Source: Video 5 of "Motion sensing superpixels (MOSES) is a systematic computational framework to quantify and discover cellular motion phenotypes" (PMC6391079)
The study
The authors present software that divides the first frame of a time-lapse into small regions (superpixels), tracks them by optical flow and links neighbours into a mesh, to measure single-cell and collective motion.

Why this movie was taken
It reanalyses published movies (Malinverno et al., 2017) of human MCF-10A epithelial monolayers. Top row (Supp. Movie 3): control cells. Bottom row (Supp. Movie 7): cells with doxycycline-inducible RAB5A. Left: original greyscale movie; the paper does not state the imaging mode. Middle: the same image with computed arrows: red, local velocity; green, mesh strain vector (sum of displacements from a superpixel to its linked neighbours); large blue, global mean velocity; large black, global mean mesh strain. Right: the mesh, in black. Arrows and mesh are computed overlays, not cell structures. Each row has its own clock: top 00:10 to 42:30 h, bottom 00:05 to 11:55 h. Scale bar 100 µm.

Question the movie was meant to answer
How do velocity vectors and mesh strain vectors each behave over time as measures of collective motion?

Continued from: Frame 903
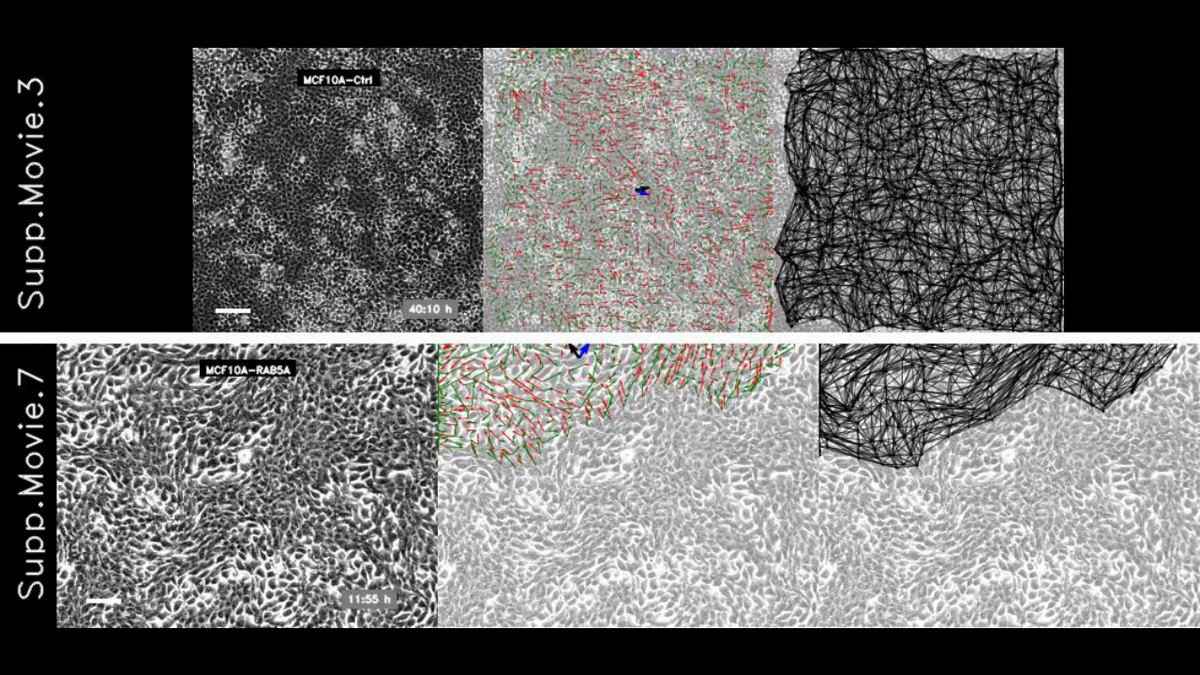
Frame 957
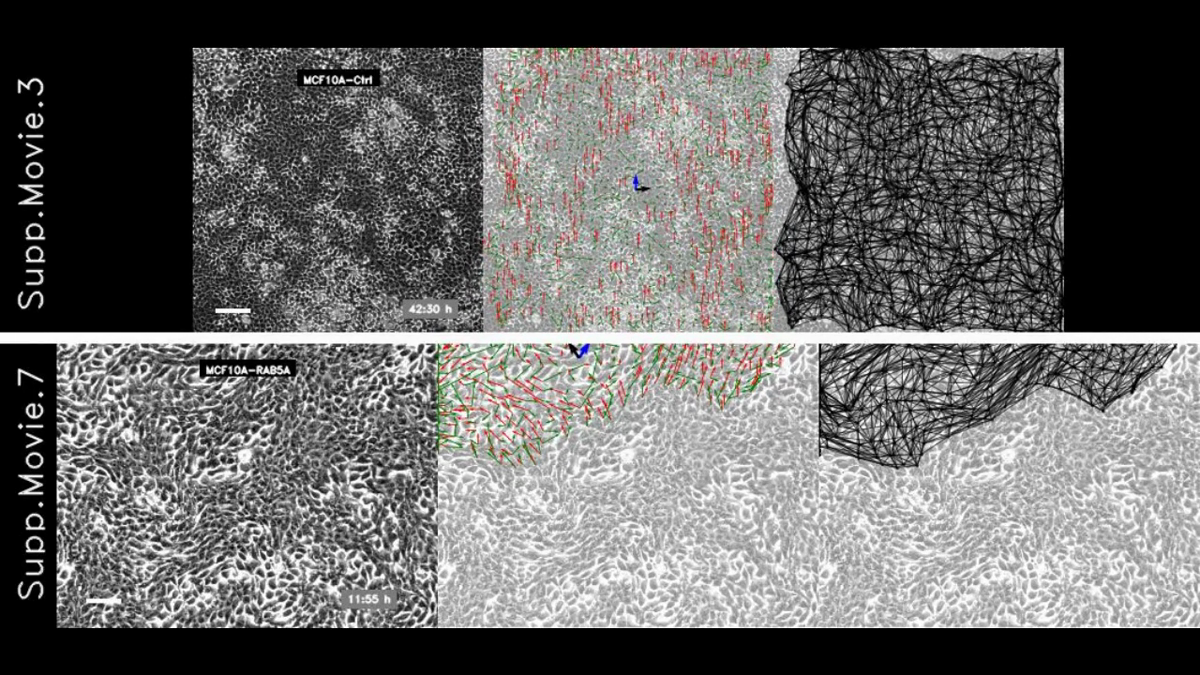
The control sheet stays caged to the end of its 42 h record, with mesh margins essentially fixed, so its cells fluctuate within their neighbours' grip without net transport. The bright borders strengthen again over most of the sheet, including the upper-left and upper-right patches, while the lower right stays dark. Groups of cells are probably changing height or tension once more, though a general brightening of the image suggests that focus or illumination contributes. The compact bright cell left of centre holds its place and stays bright to 42:30 h, more than 7 h after it turned pale. No daughters are evident, so it is more likely dying, or stalled while extruding, than dividing.

Mean velocity swings left, up, down and finally up again, whereas mean strain holds its heading. The field-spanning arrows at 40:50 h coincide with an almost motionless sheet, so they are probably tiny steps drawn large; the shared vertical arrows at 42:30 h may be stage jitter. Velocity thus reports momentary motion, and strain its accumulated history. Because strain is steady even in caged cells, a steady heading alone does not prove flow. The large mesh displacement in the RAB5A sheet, whose last frame remains held, does show it.

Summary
MCF-10A sheets balance junctional grip and crowding against each cell's ability to crawl. Control cells stayed caged for 42.5 h: their mesh tangled finely, but its margins barely moved. RAB5A cells, by contrast, flowed. They made little net progress for most of the first hour, moved as regional streams by 02:45, shared one diagonal heading at about 70 µm/h by 05:25, and had a steeper heading at about 80 µm/h by 08:00. By 11:55, when the record ends, the trailing margin of tracked cells had advanced roughly 450 µm at its slowest and over 600 µm elsewhere. Untracked cells followed with no gap opening, so cells moved while staying together. Speeds differed between regions, folding the mesh, and cells behind the patch lay elongated in curved rows. Earlier work attributes such flow to endocytosis of EGF receptor, which prolongs ERK1/2 and WAVE2 signalling and enhances lamellipodia (PMC10156599), none of which is visible here. Late in the control record, from about 24:00 h, patches of bright-bordered cells appeared, peaked at about 32 to 33 h, partly faded and then strengthened again, without net transport.

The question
The movie answers this partly. Velocity reports momentary motion: in controls its mean turned repeatedly, with stage jitter, and corner tracking failures disturbed individual arrows. Its arrow lengths also seem to be rescaled in each frame, so the longest straight arrows appear when control cells are nearly still. Strain sums displacement, so its mean turned gradually and then held its heading. At 24:10 h the control averages coincide; at 42:30 h velocity lies at right angles to the unchanged strain. In RAB5A cells they largely share an axis at 05:25, during sustained flow, but diverge by 11:55, when few tracked cells remain in view although the cells still stream together. A steady strain heading does not prove flow, because caged controls show it too; large, smooth mesh displacement does. The two rows come from different recordings, with different frame intervals and durations, and no magnitudes are plotted. Another video of the paper shows the partner fields: the 12 h control also stays largely in place, and the RAB5A sheet of the 42 h record flows more slowly, at about 24 µm/h at its fastest, and slows again after about 36 h.

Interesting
1. RAB5A cells look larger and more elongated at 11:55 than at 00:05, in curved rows. The spacing of the cell pattern grows by about a quarter and its local alignment rises, while the partner control changes little. Flow may align cell shape, or shape change may help unjam the sheet. I am fairly sure of the rows, less sure of size, since focus may have changed too. Segmenting cells with a membrane marker would show whether elongation precedes or follows local speed.

2. Control cells formed bright-bordered patches many cells wide from about 24:00 h, which reorganised over hours in place. They could mark shared changes in height or tension. No such patches are evident in the partner RAB5A field, but confidence is moderate, because focus or illumination may contribute. Confocal height maps with a myosin reporter, and a low dose of myosin inhibitor, would test this.

3. The RAB5A flock turned from diagonal to steep, with a compressed band between slower and faster regions; at the end its left side still heads diagonally while the right heads almost straight up. It may be part of a larger swirl, with junctions yielding at the shear. I am confident of the uneven advance, but the swirl is a guess. Imaging a wider field, with E-cadherin recovery after bleaching measured inside and outside the band, could test it.

